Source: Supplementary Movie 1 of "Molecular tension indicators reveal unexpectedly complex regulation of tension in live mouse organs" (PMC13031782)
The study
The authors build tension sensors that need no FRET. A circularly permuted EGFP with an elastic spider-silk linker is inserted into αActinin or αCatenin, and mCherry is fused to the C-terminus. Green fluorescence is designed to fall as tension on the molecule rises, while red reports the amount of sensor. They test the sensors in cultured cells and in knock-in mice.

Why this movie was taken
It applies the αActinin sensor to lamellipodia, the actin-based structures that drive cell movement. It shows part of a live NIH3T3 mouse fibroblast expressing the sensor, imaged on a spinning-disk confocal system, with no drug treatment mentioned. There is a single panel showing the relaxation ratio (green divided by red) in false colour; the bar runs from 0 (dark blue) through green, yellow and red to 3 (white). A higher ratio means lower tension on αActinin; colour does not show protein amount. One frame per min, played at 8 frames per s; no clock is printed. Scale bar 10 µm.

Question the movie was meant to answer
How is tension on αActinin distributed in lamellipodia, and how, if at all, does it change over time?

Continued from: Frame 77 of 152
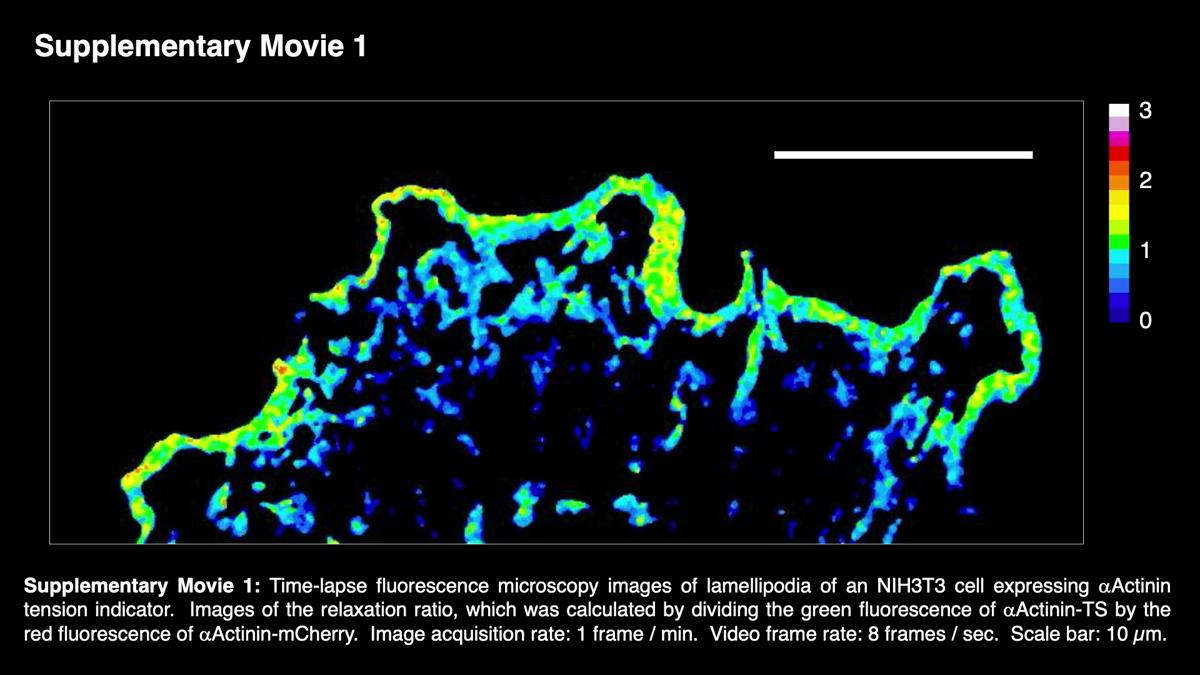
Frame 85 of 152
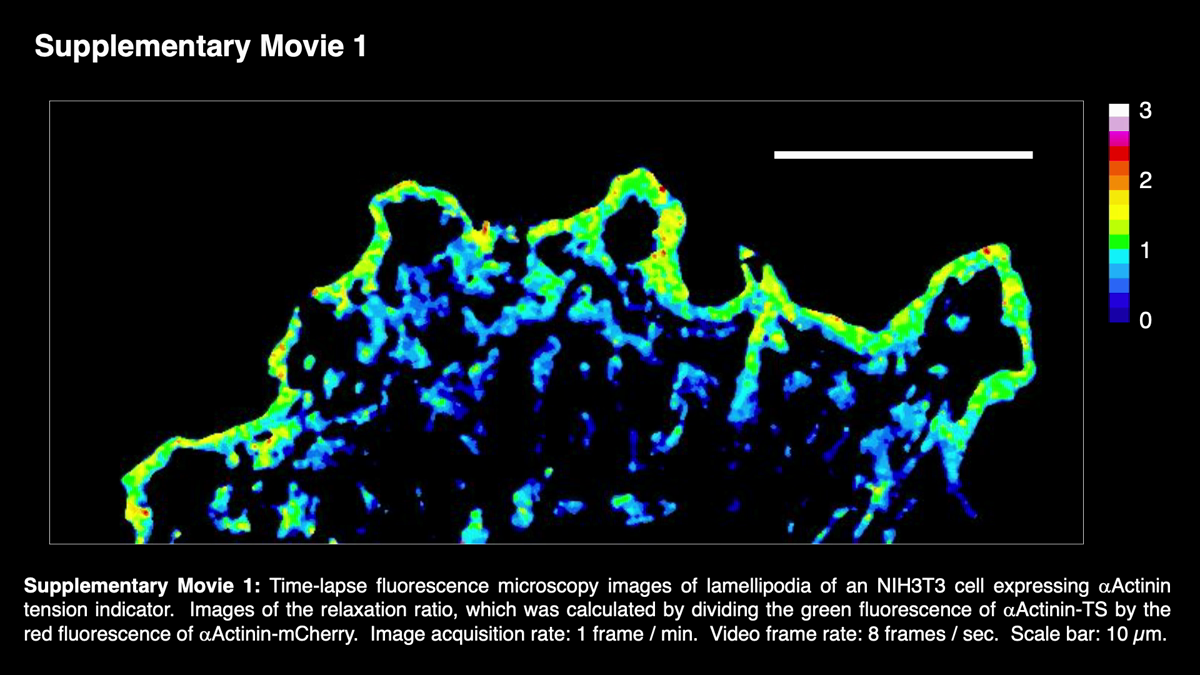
The fibroblast is dismantling the dense actin rim joining its left and middle lobes while it strengthens other parts of the edge. The joining rim first thins and slips back, then drops out in part, leaving fragments about 0.4 µm further in. The patch beneath the left stub stays mostly below 1, which fits my reading of older, loaded network left behind as the front collapses. αActinin at that stub reaches about 2, perhaps because its filaments lost connection to tension, though ratios at ragged mask edges are noisy.

Both lobe tips meanwhile creep out by only about 0.1 to 0.3 µm. Most of the left flank's rim is rebuilt, and its front recovers the 0.5 µm or more lost earlier, leaving a gap only near the notch, so that collapse was transient. Between middle lobe and spike, the bay's floor moves out by another 0.3 µm.

From spike to right lobe, the rim holds near 1 to 1.1 and relaxes to about 1.3 at that lobe, whose tip advances by about 0.2 µm while its lower outer side draws in by about 0.3 µm. The streaks behind that lobe stay mostly below 1, near 0.7, while the rim ahead relaxes, so the two zones need not change together.

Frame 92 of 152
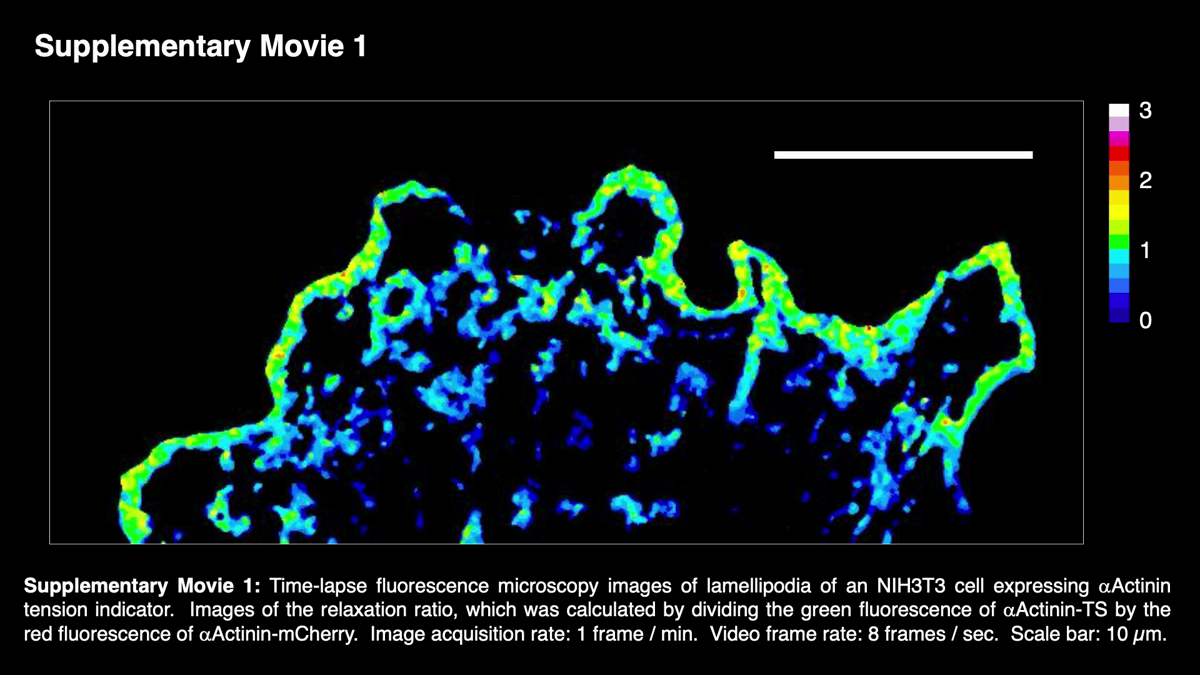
The fibroblast has now dismantled the front between its left and middle lobes while consolidating the edge on either side. Over two pattern steps, about 2 min, the very slack stub vanishes and its inner patch detaches from the left lobe's rim. That patch's front recedes by about 0.7 to 0.9 µm while its rear barely moves, so loss of actin from the front explains this better than rearward transport of the whole network. The absence of rim need not mean that the membrane has retreated there.

The left lobe's surviving rim tapers toward the gap, and its reading falls with its width, from about 1.1 at the tip to below 1 at the free end. A rim narrowing to about 0.4 µm reads low from sparse signal alone, so this shows disassembly more surely than rising load.

By contrast, the notch beside the left flank advances by about 0.6 µm and fills with a band at 1 to 1.7. The spike's outer part opens into a narrow, similarly relaxed loop, probably a small protrusion, which narrows the mouth of the bay beside the middle lobe. Interior patches merge behind the left lobe but stay mostly below 1, consistent with loaded, compacting actin.

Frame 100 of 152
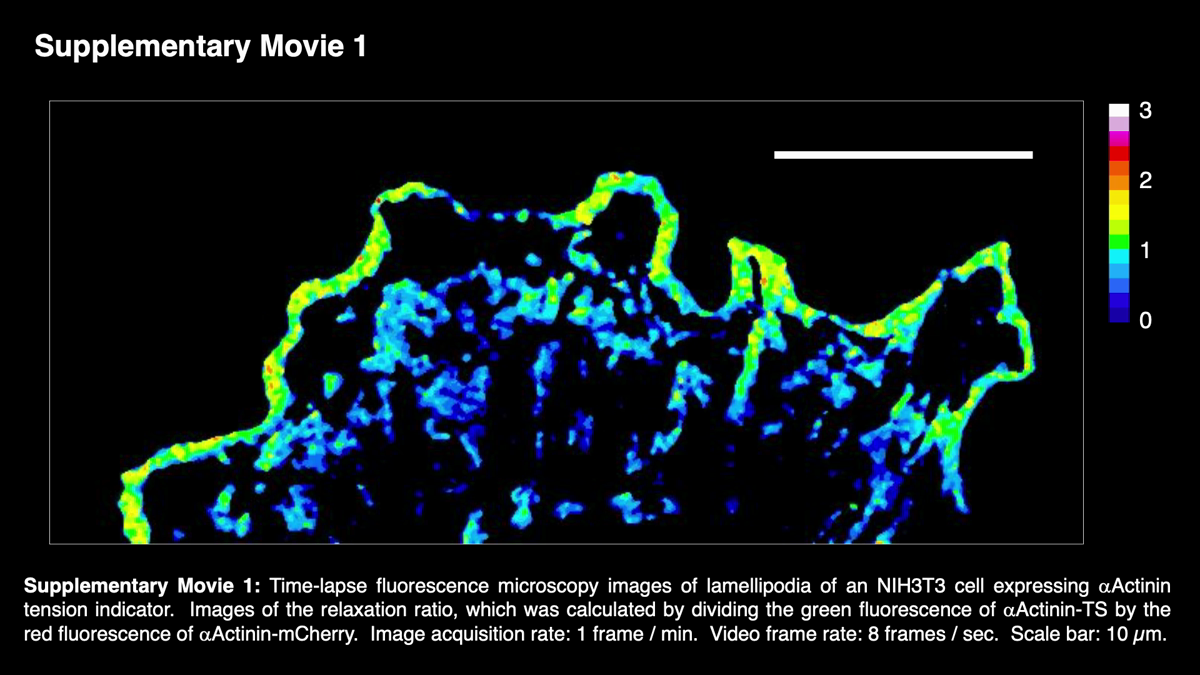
The fibroblast is re-forming the front between its left and middle lobes. Over two pattern steps, about 2 min, the left lobe's tapered rim first shortens, widening the gap to about 2 µm, then extends again, while the middle lobe's shoulder grows about 0.5 to 1 µm toward it. A beaded strand now spans most of the gap in line with the earlier fragments, suggesting a sparse front rather than deep membrane retreat.

The sparsest beads read mostly below 1, while the shoulder relaxes to about 1.5 in places. Beads only about 0.3 µm wide read low anywhere along this edge, so the newest visible rim may look loaded simply because it is sparse; its tension cannot be judged until it fills in.

The spike's loop thickens, relaxes to about 1.3 and leans toward the middle lobe, whose side also advances, so the bay between them narrows by about 0.5 µm at its base. The neighbouring concave edge and the right lobe's outer rim thin, so reinforcement is local. Behind the left lobe, a ring-like meshwork fills into a patch while αActinin shifts further below 1. This fits compaction under rising load, and its contrast with the relaxed rim argues against a uniform ratio drift.

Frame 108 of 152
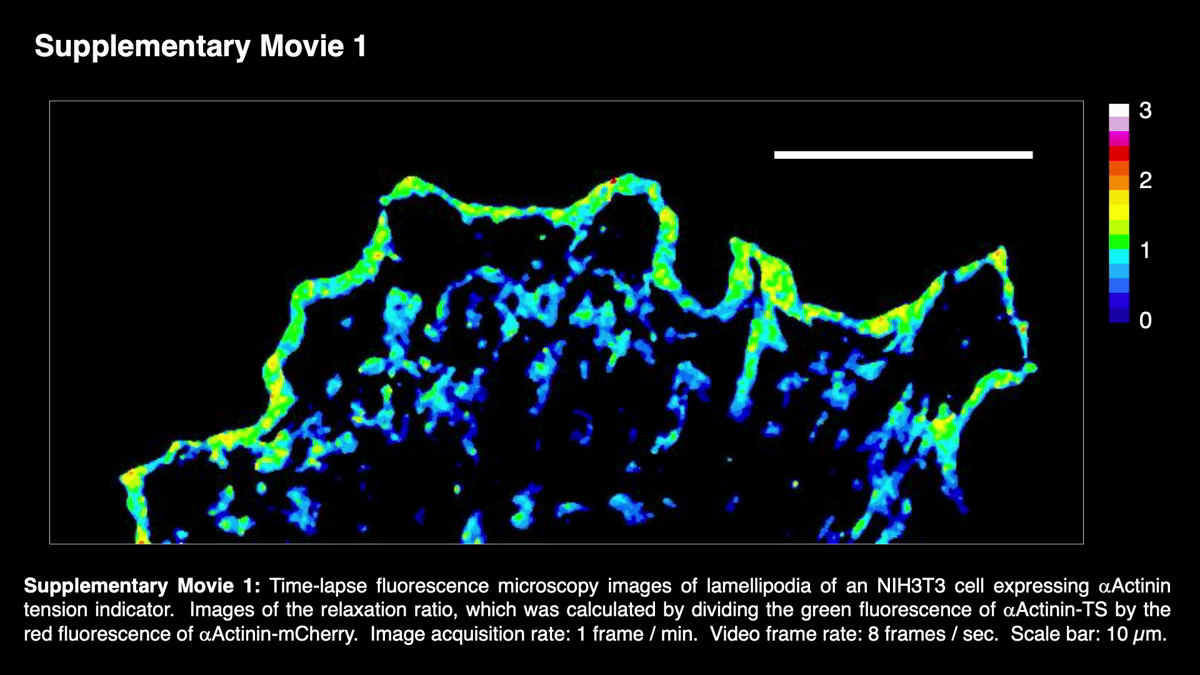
The fibroblast completes the front between its left and middle lobes, and αActinin there again reads slack before taking up some load. In two pattern steps, about 2 min, the beads fuse into a continuous rim at about 1.4, with spots near 2. The rim then thickens from about 0.4 to 0.5 µm while easing to about 1.1, with an advance of only about 0.2 µm. The order matches the earlier rebuild, but this time it is not local: the middle lobe and the left flank also slacken and then ease in the same two minutes, while interior αActinin does not follow. A shared change along the edge, or focus, could therefore contribute as well as crosslinks loading in a maturing network.

The middle lobe's tip and shoulder slip back by about 0.1 to 0.3 µm. The left lobe's shoulder pinches, the right lobe's outer rim thins and breaks up, and the lowest stretch of the left flank thins and draws in by about 0.3 µm, so the edge is being reinforced only in places.

Behind the left lobe, the meshwork patches shrink and fragment while parts of them rise towards 1. That reverses the compaction under rising load I proposed; the network is probably disassembling and releasing tension. Edge and interior changing in opposite directions argues against simple bleaching.

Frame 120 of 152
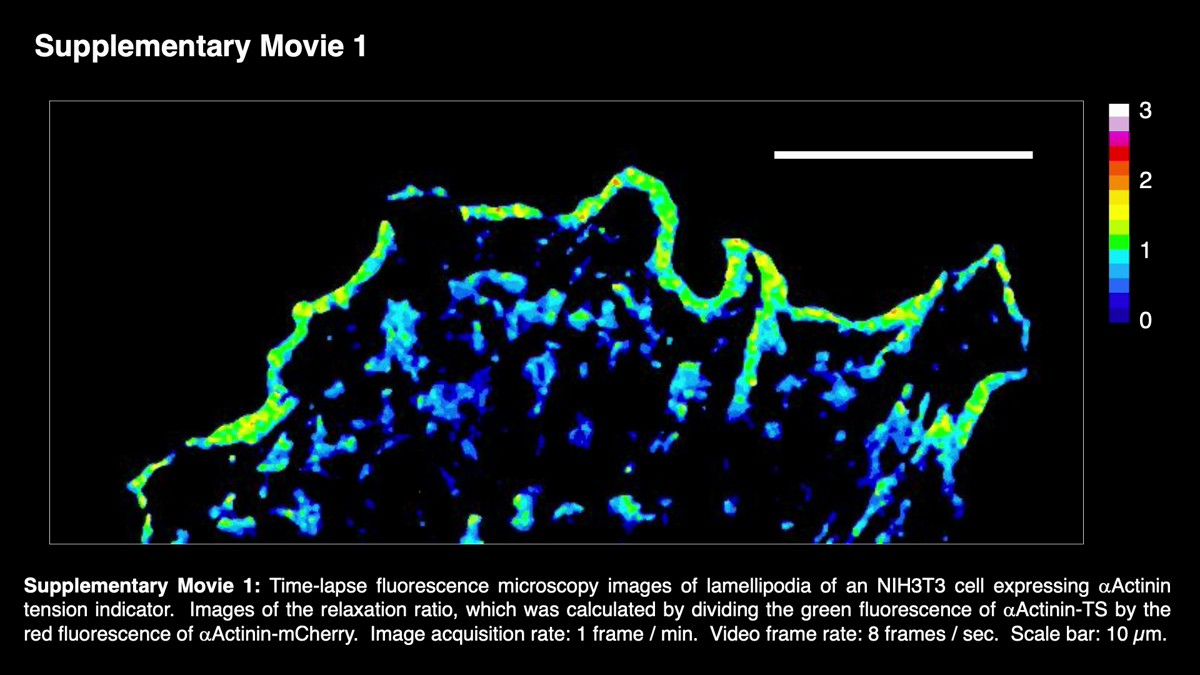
The fibroblast is losing its front at the left lobe and along the left flank while the middle lobe and the bay beside it push out. Over three pattern steps, about 3 min, the rim just inside the left lobe's tip thins to a thread reading below 1, then drops out. The tip remnant stays near 1.5 while shortening, then fades to fragments around or below 1, readings too thin to separate load from sparse signal. The adjoining shoulder flattens and slips back by about 0.5 to 0.8 µm. The lower left flank also draws in by about 0.5 µm, and its rim thins to about 0.3 µm and breaks, so retraction accompanies rim loss in both places. The right lobe's outer rim drops out too and only partly returns.

The joining rim does not simply keep loading: αActinin near the middle lobe slackens again, with spots near 2, before that end breaks up. The slack-then-loaded order is therefore not a one-way maturation.

The middle lobe's tip advances by about 0.3 µm. Its concave edge toward the spike thickens, relaxes from about 0.9 to 1 or slightly more, and fills the bay by about 0.4 µm, probably through local assembly.

Behind the left lobe, an arc-like band consolidates below 1 and deeper patches read lower again. My proposed tension release there was at most brief.

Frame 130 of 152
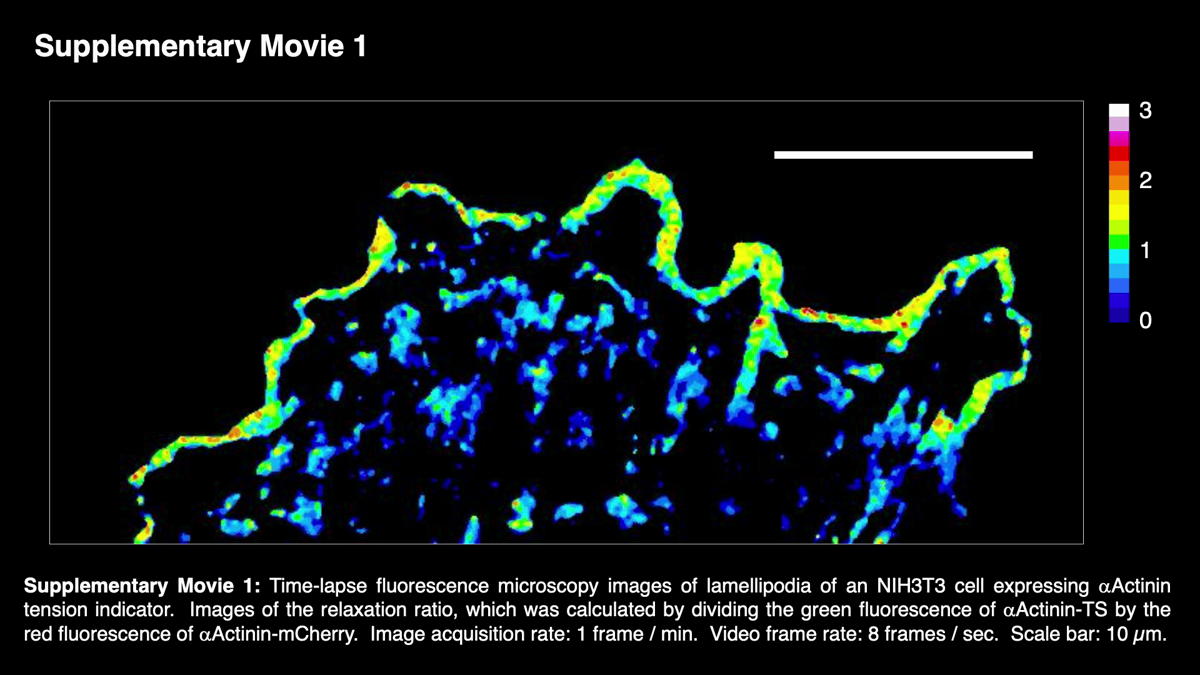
The fibroblast rebuilds the front of its left lobe, and αActinin slackens along nearly the whole edge as several parts of it advance. Over three pattern steps, about 3 min, the tip fragments fuse with the joining rim at around 1, then rise to about 1.5 with spots near 2, while the tip advances only about 0.2 µm. The rim is still only about 0.5 µm wide, so this slackness is more than rims of that width usually show, and the lobe's front loss was transient. Breaks remain at both ends of this segment.

The middle lobe's tip advances by about 0.3 µm, the right lobe's inner side by about 0.4 µm, and the floor of the bay by about 0.35 µm. Their rims and the spike's loop average about 1.2 to 1.3, and the concave edge beyond the spike averages about 1.4 and exceeds 2 in spots. The lower left flank also relaxes to nearly 1.5 although its rim stays narrow and its upper part does not advance, so neither thickness nor protrusion alone explains slackness. A shared cause is possible, such as lower membrane tension or weaker coupling to contractile actin.

Most interior αActinin stays near 0.7 as the arc-like band thins and fragments. That argues against uniform ratio drift, though focus could contribute.

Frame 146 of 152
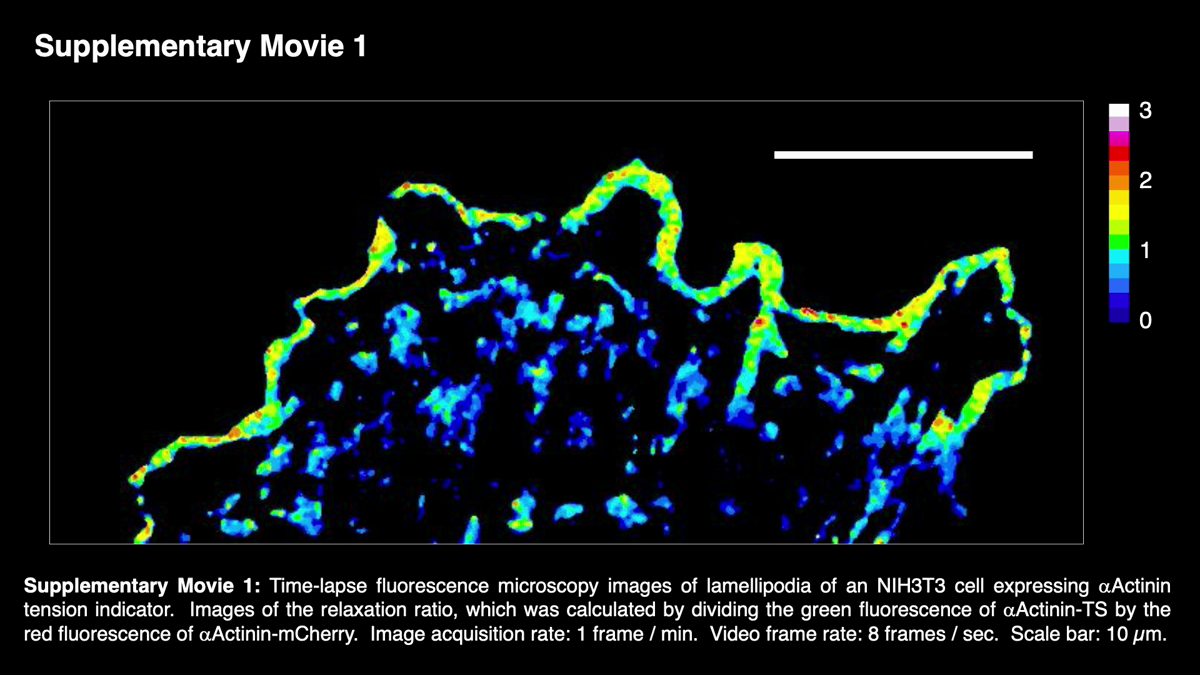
Neither the fibroblast's edge nor the load on αActinin changes here: every rim segment, break, slack spot and small interior patch keeps its place and ratio. A living lamellipodium that had been reshuffling at each step would not freeze this completely, so this is the last time point held on screen, as the first was, rather than 16 minutes of stalled actin.

The broad slackening reported in my last note therefore rests on the final time points alone. The movie cannot show whether it persists or reloads, as earlier relaxed stretches did, or whether the remaining breaks in the rim close.

What does hold across the changing part of the movie is the gradient: αActinin averages about 1.1 at the margin and about 0.75 behind it in structures of similar width, while individual rim segments swing between slacker and more loaded readings within a minute or two. How far the interior's dimmer signal lowers its ratio is not known. Branched assembly, myosin pull and membrane tension remain inferred causes, since none was imaged or perturbed.

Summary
At this fibroblast's front, αActinin crosslinks a thin actin sheet. New filaments probably assemble at the membrane while older, anchored network is pulled from behind. The first time point is held through frame 23 and the last from frame 130. Between them the pattern changes in 29 steps; at the stated one image per minute that is 29 min, and frame number is not elapsed minutes.

The lobes remodel without travelling far; the middle lobe's tip ends only about 0.5 µm further out. The left lobe advances by frame 40, then slips back by frame 55. The front joining it to the middle lobe is lost and rebuilt repeatedly: broken at frame 58, continuous at frame 77, beads at frame 100, continuous again by frame 108 and broken once more by frame 120. The left flank collapses inward by at least 0.5 µm and recovers (frames 70 to 92), and its lower part retreats again by frame 120. The most persistent movement is the filling of the bay between middle lobe and spike: from about frame 51 its floor advances about 1.5 µm while the middle lobe's side moves toward a spike that broadens from frame 92. αActinin readings in rim segments rise and fall within minutes, while most interior αActinin reads lower throughout. At the end, nearly the whole edge slackens.

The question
The movie answers this partly. αActinin appears more relaxed at the margin than in the network behind: structures of similar width average about 1.1 and 0.75, at every time point (for example frames 1, 48, 77, 100 and 146). Low readings in thin rim or small patches cannot be taken as tension (frames 40, 62 and 100). Such structures also read low in the paper's filopodium movie, where the ratio is inverted, so sparse signal lowers either ratio and may exaggerate the gradient here.

Readings also change over minutes: rim segments slacken and partly reload (frames 70, 77, 108 and 130), without strictly following advance, retreat or thickness. The cause is not shown. One cell, no tension-insensitive control, thresholded ratios and no separate channels leave absolute tension, and its link to assembly or myosin, open.

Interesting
1. Rebuilding fronts reach unusually slack values for their width, then may ease as they thicken (frames 66 to 70 and 104 to 108); the left lobe's tip slackened from about 0.9 to 1.4 at constant width (frames 70 to 77). New crosslinks may start slack and load as the network couples to flow or adhesions. Confidence is low to moderate, since other parts of the edge peaked together at frame 104, and their low start may be sparse signal. Image raw channels, a tension-insensitive sensor and labelled actin; then inhibit Arp2/3.

2. Along the spike's inner bundle, αActinin is slacker in the middle (about 1.0) than at the inner end (about 0.8) at all 30 time points, comparing only the bundle's core (frames 1, 77 and 146). Tension may build toward a contractile or anchored end. Confidence is moderate for the pattern, low for the cause. Co-image myosin II and paxillin, cut the bundle by laser, and inhibit myosin.

3. Separate edge regions slacken together, most at the end and more weakly at frame 48, while interior αActinin does not follow (frames 48, 130 and 146). A shared signal such as falling membrane tension could coordinate them. Confidence is low, because focus could contribute and the movie ends there. Record longer and faster, since edge cycles in other cells last one to two minutes and full lamellipodial cycles about ten (PMC3914813), with a membrane-tension probe, and apply osmotic shifts.

